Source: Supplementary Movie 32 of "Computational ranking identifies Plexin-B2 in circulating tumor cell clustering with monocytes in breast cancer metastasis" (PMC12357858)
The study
The authors rank cell adhesion proteins in breast cancer proteomic data, then test selected proteins, including the transmembrane protein Plexin-B2 (gene PLXNB2), in tumor cells in culture and in mice.

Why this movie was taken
It is one of a set of suspension clustering assays in several breast cancer lines. Here the cells were transfected with a pool of siRNAs against PLXNB2 (siPB2); companion movies show control siRNA and a single PLXNB2 siRNA. The line is not named in the movie list; it is probably a human line such as SKBR3 or HS578T. According to the methods, cell lines are dissociated to single cells and 20,000 are plated per well in 96-well plates with a non-adhesive PolyHema coating, then imaged in an IncuCyte live cell imager. Transmitted light, greyscale, no fluorescent marker; single panel. Field 1.70 x 1.27 mm, scale bar 300 µm. The file has 8 frames; no clock is printed and the frame interval is not stated.

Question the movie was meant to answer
How are cells given PLXNB2 siRNA arranged in the well over time, and does this differ from control cells?

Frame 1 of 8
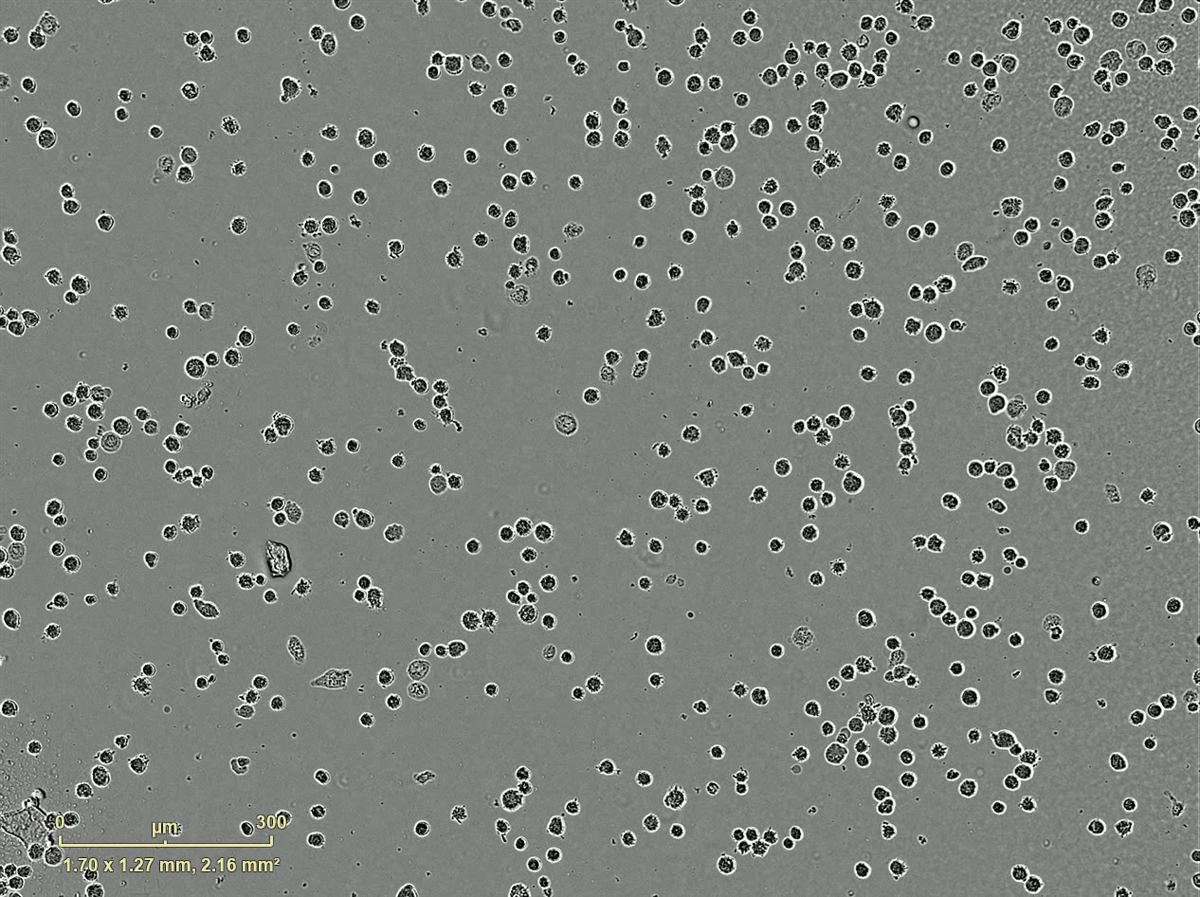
These are breast cancer cells held in suspension, where the only firm anchorage they can find is one another. The PolyHema coating denies integrins a substrate, so cells meet as they settle, drift or push out protrusions. Cell-cell receptors such as cadherins would then hold the contacts, and cortical actomyosin would normally tighten them into a compact cluster. Plexin-B2 is a transmembrane semaphorin receptor which, in other systems, signals through Rap and Rho GTPases to adjust adhesion and cortical tension. The siRNA pool should lower its level, though nothing in this movie reports how far, and the test is whether cells still gather and hold together.

At this point the population is still mostly dissociated: hundreds of rounded cells lie singly or in pairs, with some short chains and loose groups of roughly three to ten. Each cell in these groups keeps its own round outline, so they are touching but not compacted, and they may be chance neighbours or leftovers of incomplete dissociation. Many cells carry knobbly or spiky surfaces, probably blebs and protrusions of a detached cortex. A few pale, granular cells are probably dying, and rare elongated ones suggest slight residual attachment. This sparse arrangement is the baseline and does not yet show a knockdown effect.

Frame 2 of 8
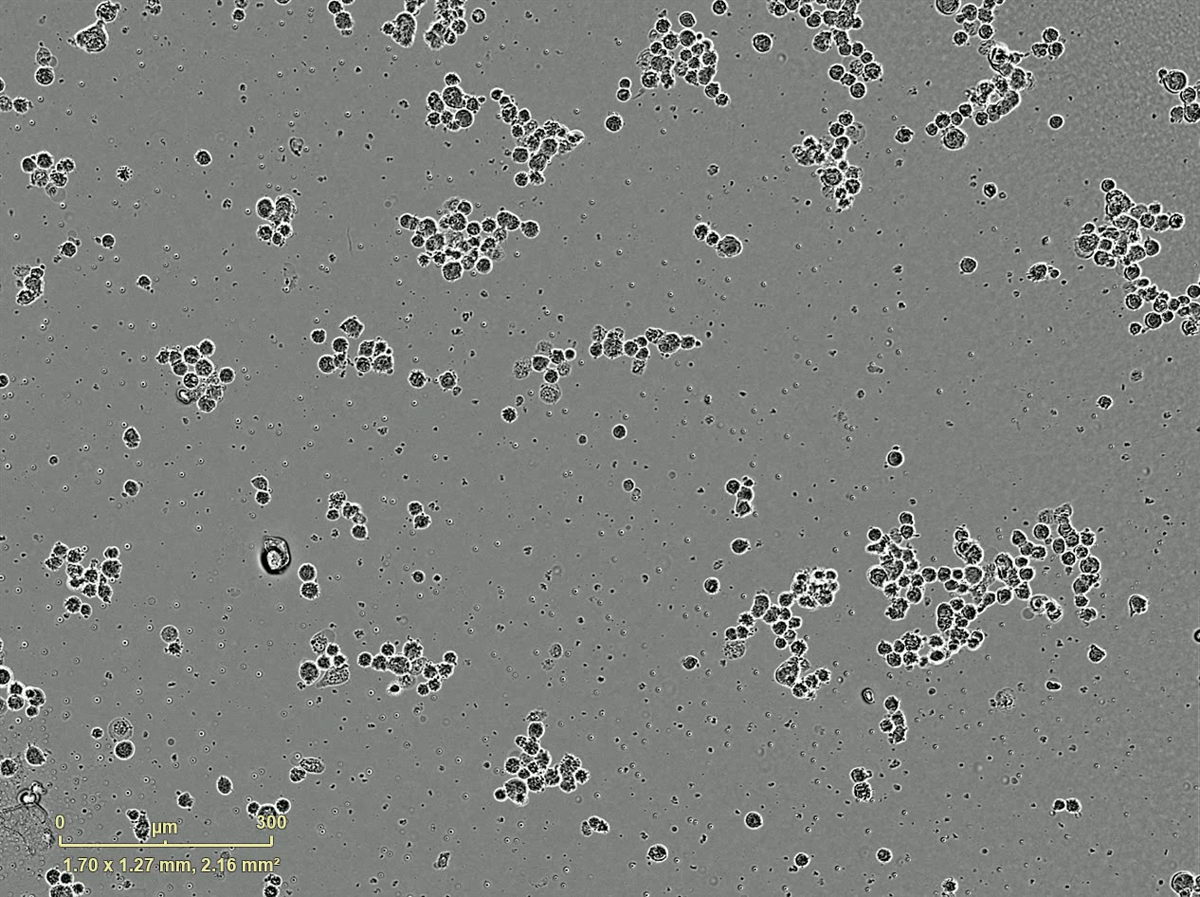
The cells have moved from a dispersed suspension to many-celled aggregates, so siPB2-treated cells can still gather. Most singles now belong to groups of about ten to several dozen, with cleared spaces between them; the largest is a branched network nearly 400 µm long where cells had been scattered singles and short chains. Settling, fluid drift and chance collisions probably bring cells together, while remaining cell-cell receptors may hold them.

Gathering has outpaced compaction. Most members remain round and individually outlined, joined in chains and open branches with gaps, as expected if cells stick where they first touch and then rearrange little. Control siRNA cells at the same frame are just as round and just as openly linked, so this looseness is probably an early stage of normal clustering here. The control networks are larger: its biggest covers about twice the area of the biggest one here.

Many more small particles now lie between groups, probably blebs and fragments shed by stressed or dying cells. They rise about as much in the control, so Plexin-B2 loss need not explain them. Many remaining cells still carry knobbly surfaces, so the cortex has not clearly settled.

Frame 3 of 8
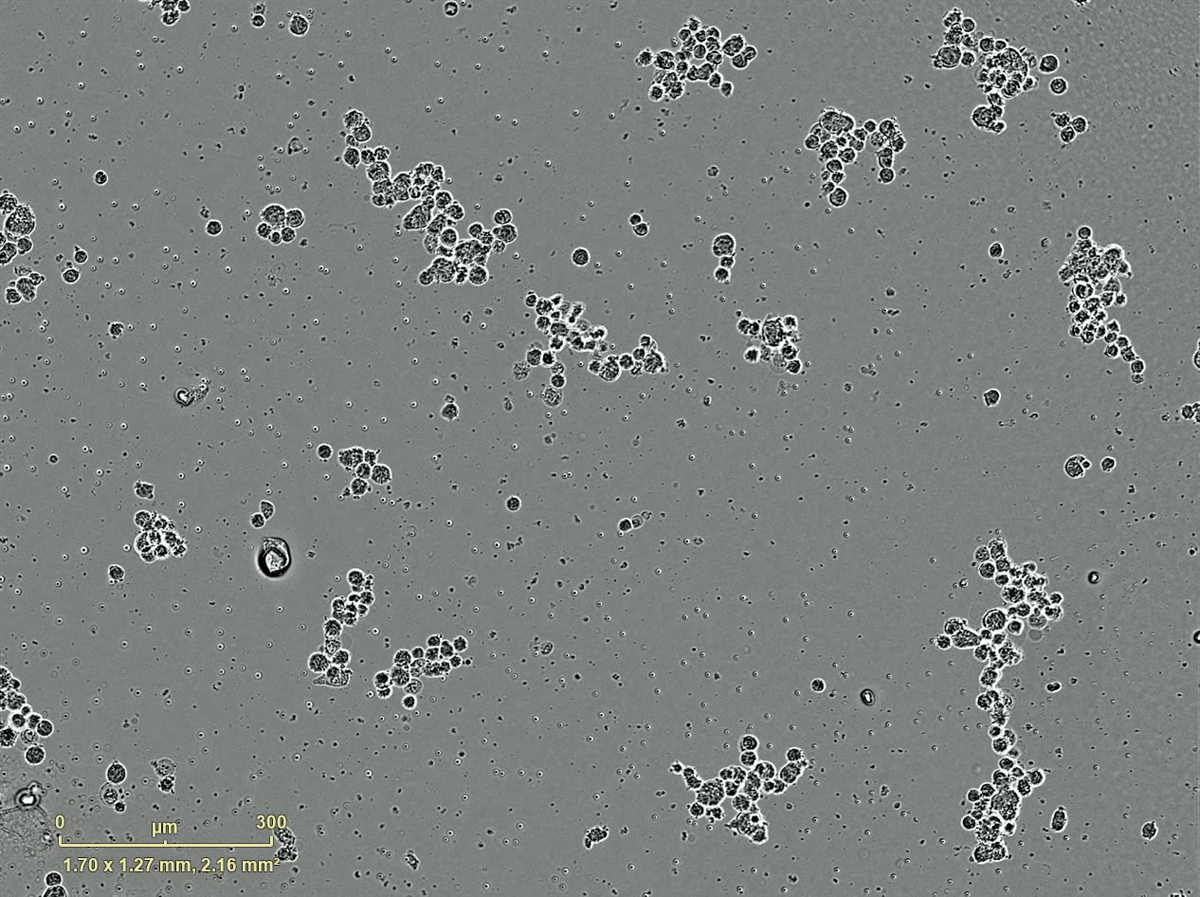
The siPB2-treated cells now gather mainly as whole aggregates meet, rather than by adding singles. Fewer cells remain alone, and neighbouring groups in the upper left have probably joined into one elongated aggregate of several dozen cells. Groups have shifted by up to roughly 100 µm or more while much of the debris between them stayed put, so the aggregates are loose on the coating and probably carried by fluid motion. With jumps this large between frames, exact lineages are uncertain, and some cells may have left the field.

Contacts bear at least gentle load: groups stay many-celled as they shift, and the lower-right aggregate is now a string over 500 µm long held together by a bridge one or two cells wide. Residual adhesion is therefore likely, although chance contact could also add links.

Compaction has started in patches. The newly joined upper-left aggregate and several other groups now contain smooth-rimmed lobes about 40–50 µm across with few internal outlines, roughly twice the width of a typical single cell. They are probably a few cells tightening together, though unusually large cells could look similar. Most other cells stay round at ragged edges, with little sign yet of cortical tension rounding whole aggregates.

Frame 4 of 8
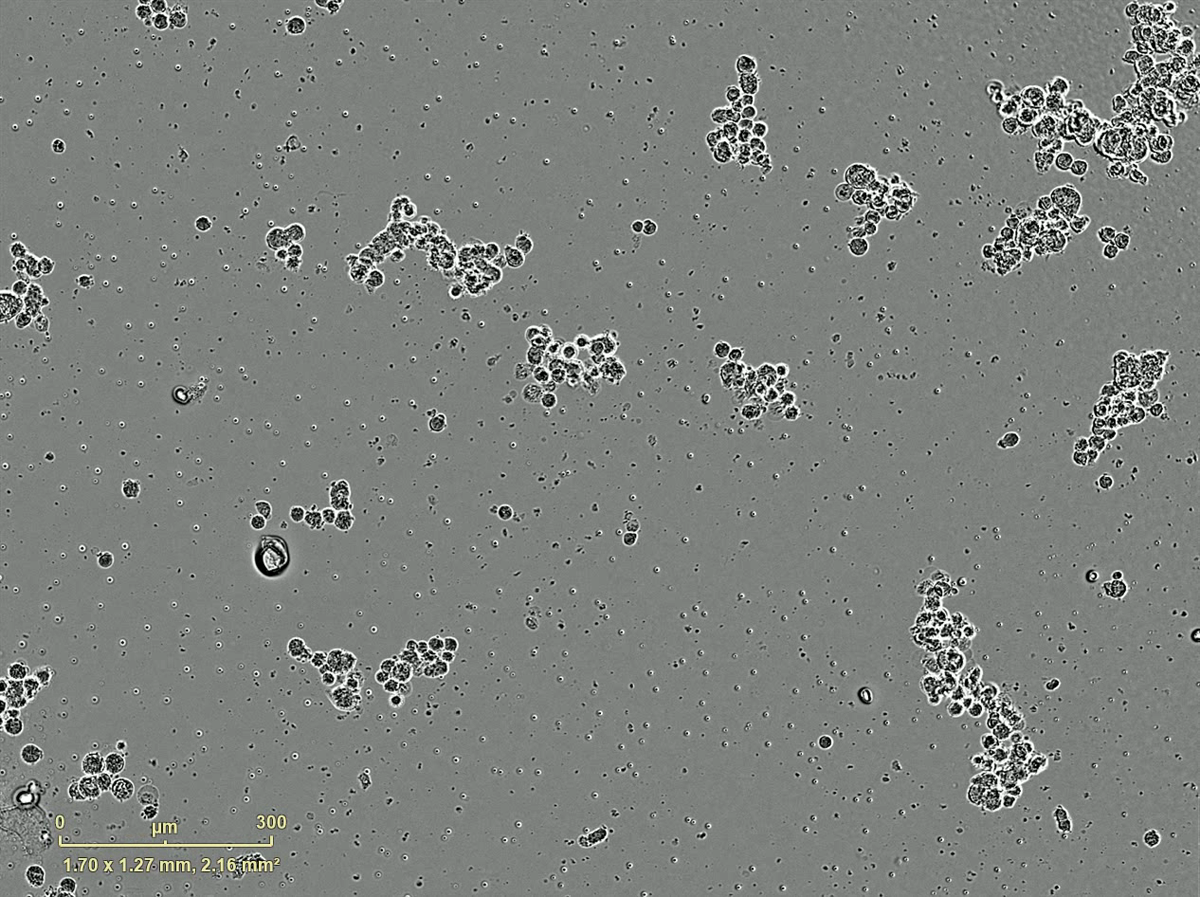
The siPB2-treated aggregates are now rearranging internally as well as joining, so the local compaction seen in frame 3 is continuing. Branched groups have drawn in: the central cluster's two arms now form one denser patch, and the upper-right group with two dangling arms has gathered into a lump with a short tail. Cells probably roll over one another and enlarge their contacts, although fluid motion could also fold loose arms. This weakens my frame 2 suggestion that cells rearrange little after first touching.

The lower-right string has shortened from about 540 to 390 µm and its thin bridge is thicker. A neighbouring group has left its place and may have joined it, so contraction alone need not explain this. The large upper-right mass holds more cells than that area did before, implying recruitment from outside the field.

Within this mass and the group below it, smooth-edged lobes mostly about 40–50 µm across have lost most internal cell outlines, probably small compacted clumps, though unusually large cells could look similar. Overall shapes remain irregular: cohesion is building in patches, without rounding whole aggregates.

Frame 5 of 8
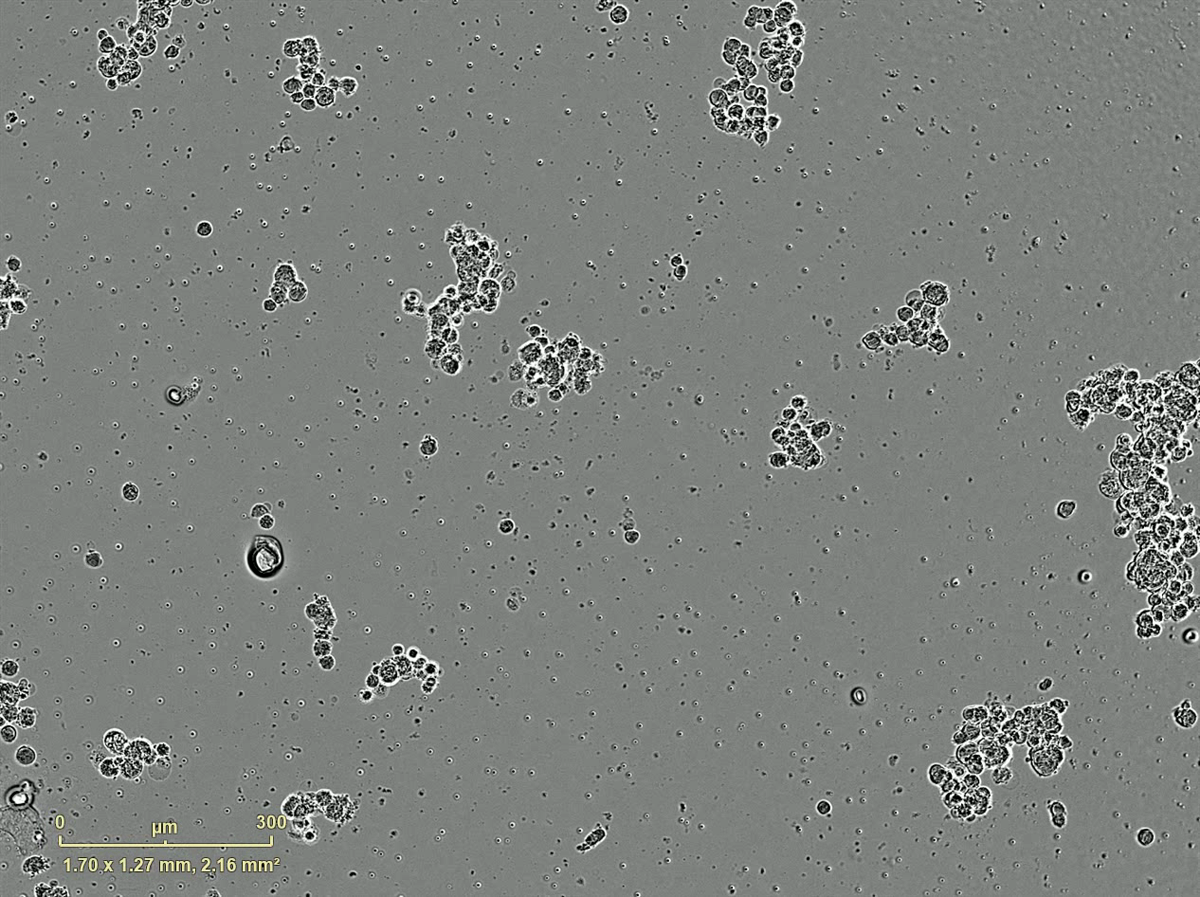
The siPB2-treated aggregates keep building by merging with one another, and the joins now extend over several hundred micrometres. The upper-right mass, the group below it and the right-edge group have left their places, and one continuous mass about 400 µm long now lies along the right edge; they probably coalesced, though the field edge hides part of it. Several groups moved 100 µm or more while many singles stayed put, so transport probably reflects flow or rolling of bulky aggregates rather than cell migration.

The lower-right string has apparently folded into a broad arch about 250 µm across, down from a length of about 390 µm, without breaking into separate pieces in view. Its contacts therefore flex and hold, through fluid folding, active contraction or both.

Compaction is strengthening locally. Smooth-rimmed lobes about 50–70 µm across, with few internal outlines, sit within both large aggregates and are probably several tightly joined cells. Rounded cells and notches still surround them, so lobes have not fused into one smooth spheroid. Control siRNA aggregates at the same frame show the same mix of smooth lobes and round cells, so Plexin-B2 loss has not visibly delayed the start of this step. The control's largest aggregate is bigger, about 76,000 µm² in view against 42,000 here.

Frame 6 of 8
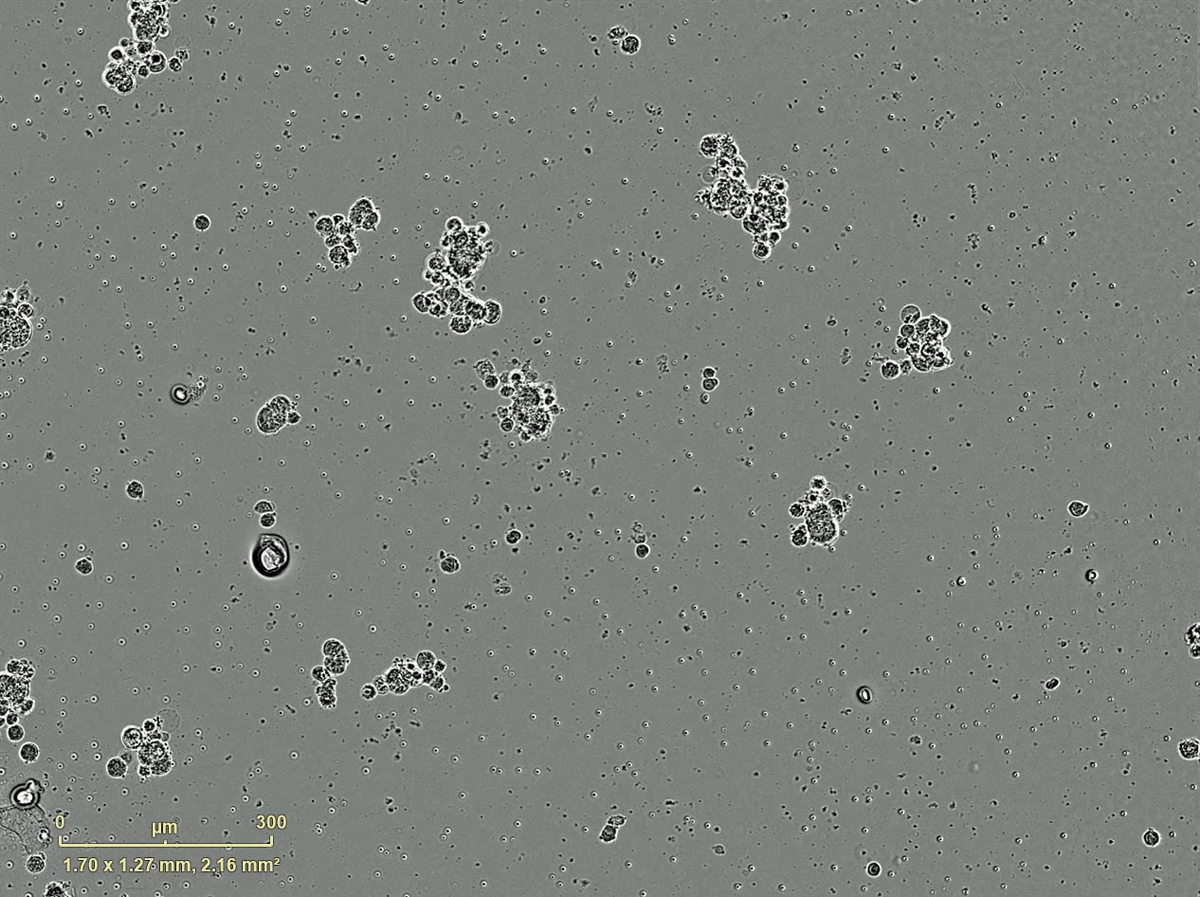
The largest siPB2-treated aggregates have left the field, probably as intact bodies. The right-edge mass and the lower-right arch are gone, with only a sliver at the edge, and cell-covered area in view has fallen by about 40%, yet the number of singles and pairs barely changes and no trail of freed cells appears. Dissociation would have left many rounded cells, so rolling or flow out of view fits better. Several remaining groups also shifted in broadly the same direction, some by over 150 µm, supporting passive transport. The smaller aggregates now in view therefore do not show loss of adhesion.

Compaction advances in those that stayed. A group of about four rounded cells or small clumps has apparently become an oval about 50 µm across made of two closely pressed bulges, with a small cell attached, and the group left of the departed mass now has a lobe roughly 45 by 60 µm. Cells probably enlarge their contacts as cortical actomyosin tightens the outer surface. Compaction is thus still possible after siPB2 treatment, at least locally, although loosely attached round cells persist around many lobes.

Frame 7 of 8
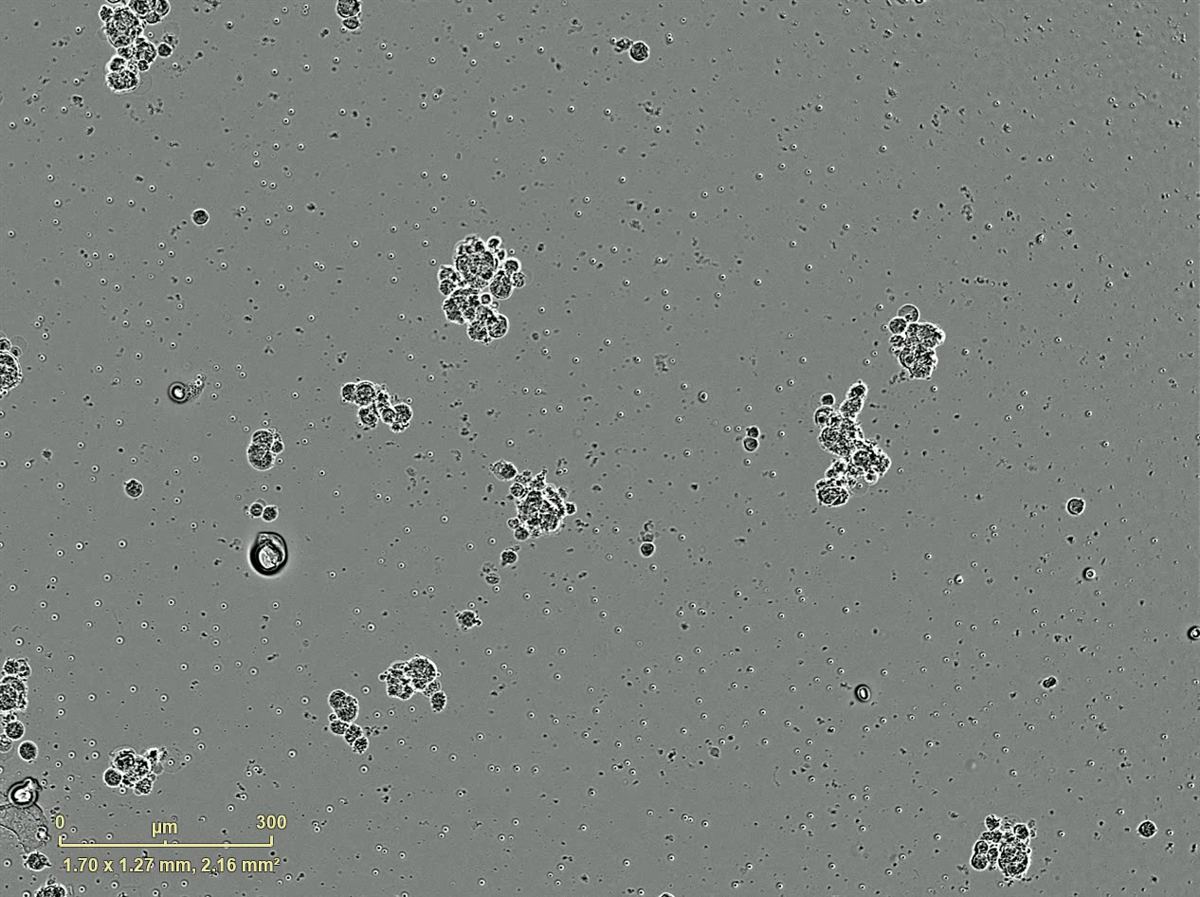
The siPB2-treated groups are mostly being carried as intact units while tightening locally. The double-bodied upper-right aggregate has probably travelled about 400 µm down the field, and the smooth-lobed group below it seems to have moved about 500 µm to the lower right; each keeps nearly the same area. A group lying near both barely moved, as did many singles, so a uniform current is unlikely; rolling, local flow or uneven sticking to the coating fits better, and migration this far seems unlikely. With jumps this large the matches are tentative, but if correct, even the narrow waist of the double-bodied aggregate held.

The upper of the two central aggregates shows the clearest compaction: its straggling round cells and lower chain have become several adjoining smooth lobes, the largest about 50–60 µm across. Its outline is rounder but its area is unchanged, so cells have mainly been drawn into the body. Deep notches persist between lobes, so tension has not rounded the whole aggregate. The small oval near the left now shows separate bulges too.

Control aggregates at this frame are also notched and fringed by round cells, but their largest body covers about 69,000 µm² against 13,000 here, with lobes up to roughly 95 µm. Departed aggregates exaggerate that gap, yet it agrees with the smaller siPB2 aggregates at frames 2–5.

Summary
Breast cancer cells denied a substrate by the PolyHema coating can anchor mainly to one another. Cell-cell receptors should hold contacts, and cortical actomyosin should then tighten them. The frame interval is not stated, so times are frame numbers; frame 8 repeats frame 7. In frame 1, siPB2-treated cells are mostly rounded singles, pairs and small loose groups. By frame 2 most have joined open chains and branched groups. In frames 3–5 whole groups meet and apparently merge, producing a mass about 400 µm long by frame 5. Smooth lobes with few internal outlines, probably tightly joined cells, are present by frame 3, and from frame 4 branches draw in around them. The largest aggregates are absent in frame 6, probably carried out of the field, since singles do not increase and no trail of freed cells remains. By frame 7 the remaining groups are denser but still notched, knobbly and fringed by round cells. Rolling or local flow probably moved the aggregates; adhesion held them together as they bent and travelled.

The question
SiPB2-treated cells go from dispersed (frame 1) to loose, branched multicellular groups (frames 2–3), then to fewer, denser but irregular aggregates (frames 4–7), with some singles and pairs remaining. Clustering is therefore not abolished, and local compaction still occurs. The control siRNA movie of the same set starts at similar cell cover and gathers by the same frame, but into larger aggregates: its biggest covers about 68,000–88,000 µm² in frames 2–7, against 31,000–42,000 here in frames 2–5. The single PLXNB2 siRNA movie agrees, at about 24,000–29,000 in frames 2–6 and 15,000 in frame 7. The main difference is thus aggregate size rather than timing. Open chains, notches and a fringe of round cells occur in control too, and none of the three forms one smooth spheroid in view; control does not leave fewer singles. This fits a modest role for Plexin-B2 in building or keeping large aggregates. It rests on one field per condition, edges cut large aggregates, and departures make late sizes unreliable. Knockdown level is not shown. In human stem cells, PLXNB2 knockout aggregates were large but broke up easily under shear (PMC8517024), so the effect on size may depend on cell type and assay.

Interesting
1. Compaction is patchy: smooth lobes adjoin loose round cells (frames 3–7). Control aggregates are patchy too, so uneven knockdown is not needed to explain it; differing cadherin or contractility between cells could. I am fairly sure of the pattern, but not its cause. Staining for Plexin-B2, E-cadherin and phospho-myosin, with confocal sectioning, would test it.

2. Several singles and pairs barely move while aggregates travel hundreds of micrometres; one pair near the left side seems to stay within about 10 µm from frame 3 to frame 7. One aggregate also stayed put between frames 6 and 7 while two nearby moved about 400 and 500 µm, so a uniform current is unlikely. Cells may stick unevenly to the coating, or bulky groups may roll. I am fairly sure of the contrast, less of identity. Gentle shaking, faster imaging and integrin blocking would help separate these.

3. Small particles become nearly three times as numerous between frames 1 and 2, and rise at least as much with control siRNA and the single PLXNB2 siRNA. Plexin-B2 loss is therefore probably not the cause. Cells may shed blebs or fragments after dissociation, or some may die from detachment or transfection. I am sure of the increase, unsure of its source. Annexin V, a caspase reporter and a membrane dye, compared with untransfected cells, would tell.

